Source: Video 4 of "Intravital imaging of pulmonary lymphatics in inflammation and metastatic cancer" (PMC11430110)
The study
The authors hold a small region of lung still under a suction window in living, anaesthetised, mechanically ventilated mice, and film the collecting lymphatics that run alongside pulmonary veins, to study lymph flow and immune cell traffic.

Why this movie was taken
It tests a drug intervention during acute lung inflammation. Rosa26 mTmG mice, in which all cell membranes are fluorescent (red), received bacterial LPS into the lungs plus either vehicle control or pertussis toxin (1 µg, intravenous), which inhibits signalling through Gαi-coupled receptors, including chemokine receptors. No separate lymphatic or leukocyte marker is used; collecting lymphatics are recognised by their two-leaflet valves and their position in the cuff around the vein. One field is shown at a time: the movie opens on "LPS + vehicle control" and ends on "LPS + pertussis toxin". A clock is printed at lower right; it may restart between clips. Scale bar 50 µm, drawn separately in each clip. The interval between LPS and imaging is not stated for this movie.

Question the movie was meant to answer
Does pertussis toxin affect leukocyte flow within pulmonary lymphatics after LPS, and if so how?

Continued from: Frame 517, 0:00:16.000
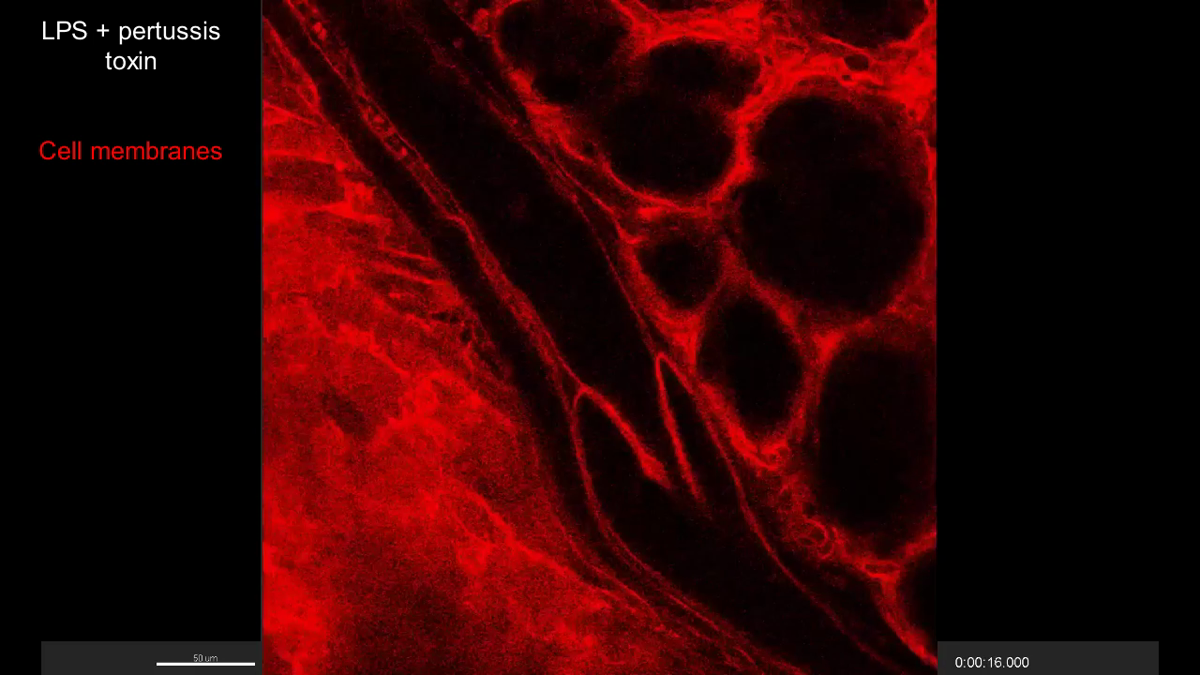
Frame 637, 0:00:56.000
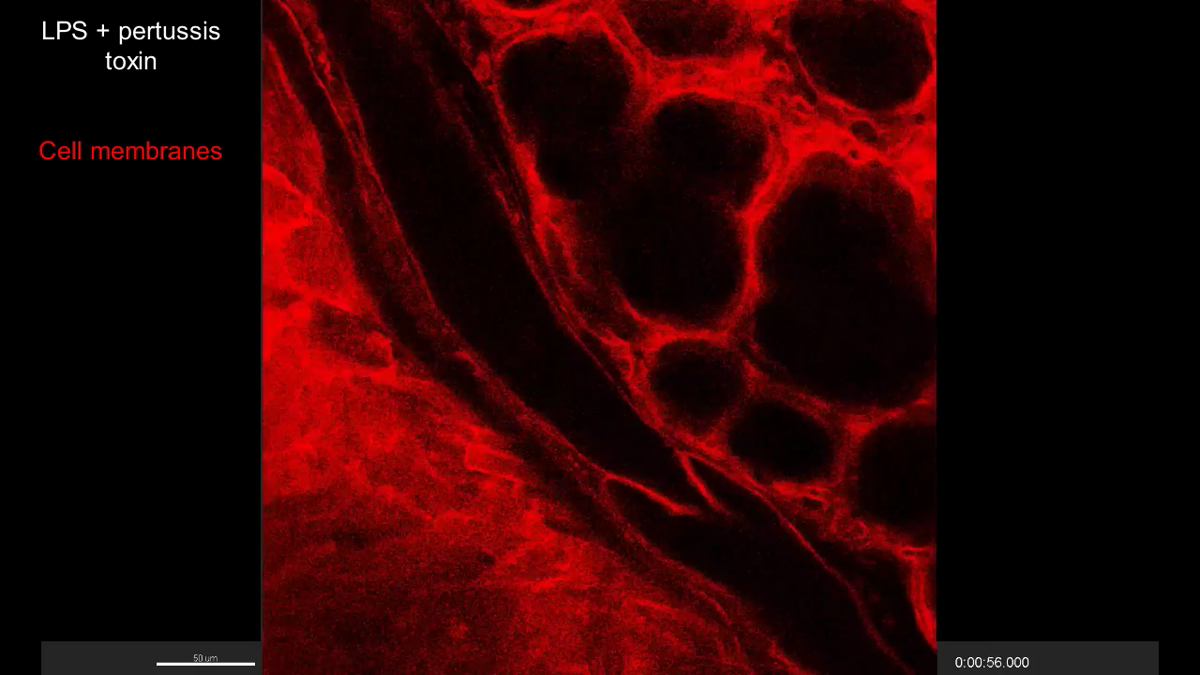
Lymph in the pertussis toxin-treated lung stays nearly free of leukocytes about 40 seconds later, so the emptiness at 16 seconds was not a brief gap between passing cells. No moving cell has crossed either side of the valve in the images between, although the tissue has kept rocking. The dim body upstream of the valve is still there, within a few micrometres of its earlier place when the vessel returns to the same position, so it behaves as something fixed and not as a cell suspended in lymph.

The vessel is not collapsed: its lumen remains wide, both leaflets are intact, and the same alveoli and vein wall still border it. The alveoli look stretched or flattened along with the leaflets, which points to scanning during motion more than to real remodelling or valve closure.

At the control's drift of roughly 15–40 µm per second, this interval would bring in about 600–1,600 µm of new lymph, more than the length of vessel in view. If net flow has stalled, though, the same cell-free lymph may simply be sloshing in place.

A sustained fall in leukocyte load is the clearest difference from control. It fits Gαi-dependent entry into lymphatics or earlier recruitment into lung, but one field per treatment cannot separate these from vessel-to-vessel variation.

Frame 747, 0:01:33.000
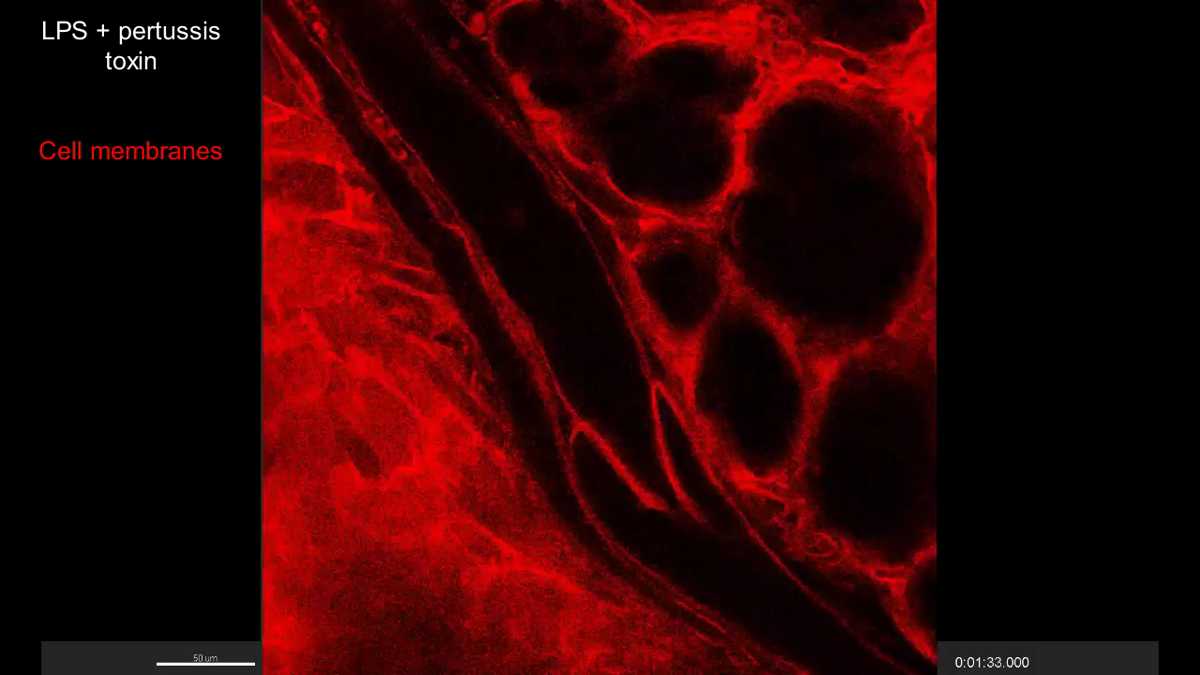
Lymph in the pertussis toxin-treated lung still carries no visible leukocytes in transit, now 77 seconds after the first view of this vessel. No bright rounded cell enters the lumen or lingers at the leaflets, where cells kept recurring in the control. The dim body upstream of the valve remains where it has been throughout. It could be a single leukocyte adhering to the lymphatic wall out of focus, or part of the wall itself; the membrane label cannot tell. The moving population is therefore absent, and at most one cell lingers.

The lymphatic itself looks intact: its lumen stays wide, and the leaflet tips remain apart. Leaflets and a neighbouring alveolus lengthen together, so scanning during motion, more than valve action, explains their new shape.

A few small bodies still lie in a narrow strip of tissue between the lumen and the vein. At about 4–6 µm they are smaller than the cells in the control lumen, so they may be cell fragments, parts of resident cells or contents of a small blood vessel; they are weak evidence for leukocytes waiting outside. Reduced entry into lymph and reduced recruitment from blood both remain possible. Pertussis toxin is thus associated with lower leukocyte load here; its effect on lymph speed cannot be measured without moving cells to follow.

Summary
Collecting lymphatics carry lymph and leukocytes out of the lung, and their valves favour one direction. In the LPS + vehicle vessel (0 to about 20 s), roughly ten rounded, leukocyte-sized cells are in view at once. Each stroke carries them 100–150 µm past an open valve leaflet in mid-channel, less beside the leaflet, then most of the way back within about 0.55 s. Vein and wall rock at the same rate, about 108 per minute, so ventilation probably drives this sloshing. Beneath it runs a steady forward drift: 30–40 µm per second upstream of the leaflet, slowing to 10–20 µm per second under and beyond it. Fresh cells, including one clump, keep entering. Other cells linger at the leaflet edge, the pocket and the wall, sheltered or weakly adherent.

In the LPS + pertussis toxin vessel (0 s to 1 min 33 s on its own clock), the tissue still rocks, though one image per second cannot resolve the rhythm. The lumen stays wide and both leaflets look intact, but no leukocyte is seen moving through. One dim body about 10 µm across stays fixed upstream of the valve.

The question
Yes, in these fields: pertussis toxin is associated with near-absence of leukocytes from lymph. The movie answers this partly. Control views from 0 to 20 s show cells both moving and lingering; the toxin clip shows none moving from start to finish, and at most one possible adherent cell. Sparse sampling is unlikely to explain this, because at the control's drift a cell would stay in the field for many images, though dim or out-of-focus cells could be missed. This fits Gαi-dependent entry into lymphatics. In the same study's companion movies, a Ccr7-knockout vessel after LPS also shows no visible luminal leukocytes. Reduced recruitment from blood could also contribute, since pertussis toxin inhibits early neutrophil recruitment in infected mouse airways [PMC2738961], as could effects on endothelium. With one vessel per treatment, variation matters: an antibody-control LPS vessel in a companion movie holds only a few cells at a time. Lymph speed under toxin cannot be judged without moving cells as tracers.

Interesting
1. Lymph reverses past a leaflet that never visibly closes, so only about 10–20 µm of each 100–150 µm stroke is kept as net transport. Brief reversals may be too weak to shut the valve. The reversal and drift are fairly certain; lack of closure is less so, because only one leaflet is clear. Ventilation may not supply the net part: in a companion LPS movie, cells keep flowing with the ventilator off. Test with fast volumetric imaging of both leaflets and tracer beads while varying or pausing ventilation.

2. Cells recur at the leaflet's free edge and pocket. Valves could briefly hold leukocytes by slow flow or adhesion. I am moderately sure of the recurrence and unsure of the mechanism. Track individually photoconverted cells, compare them with inert beads of similar size, and block integrins or ICAM-1.

3. A dim body holds its place in the toxin-treated vessel for over a minute while the tissue rocks. It could be a leukocyte adhering without Gαi signalling, or simply a feature of the wall. Small bodies of 4–6 µm also lie between lumen and vein, but they are small for leukocytes. My confidence is low for both. Label leukocytes and lymphatic endothelium, count cells inside and outside with and without toxin, and transfer toxin-treated leukocytes into untreated inflamed lungs to separate entry from recruitment.

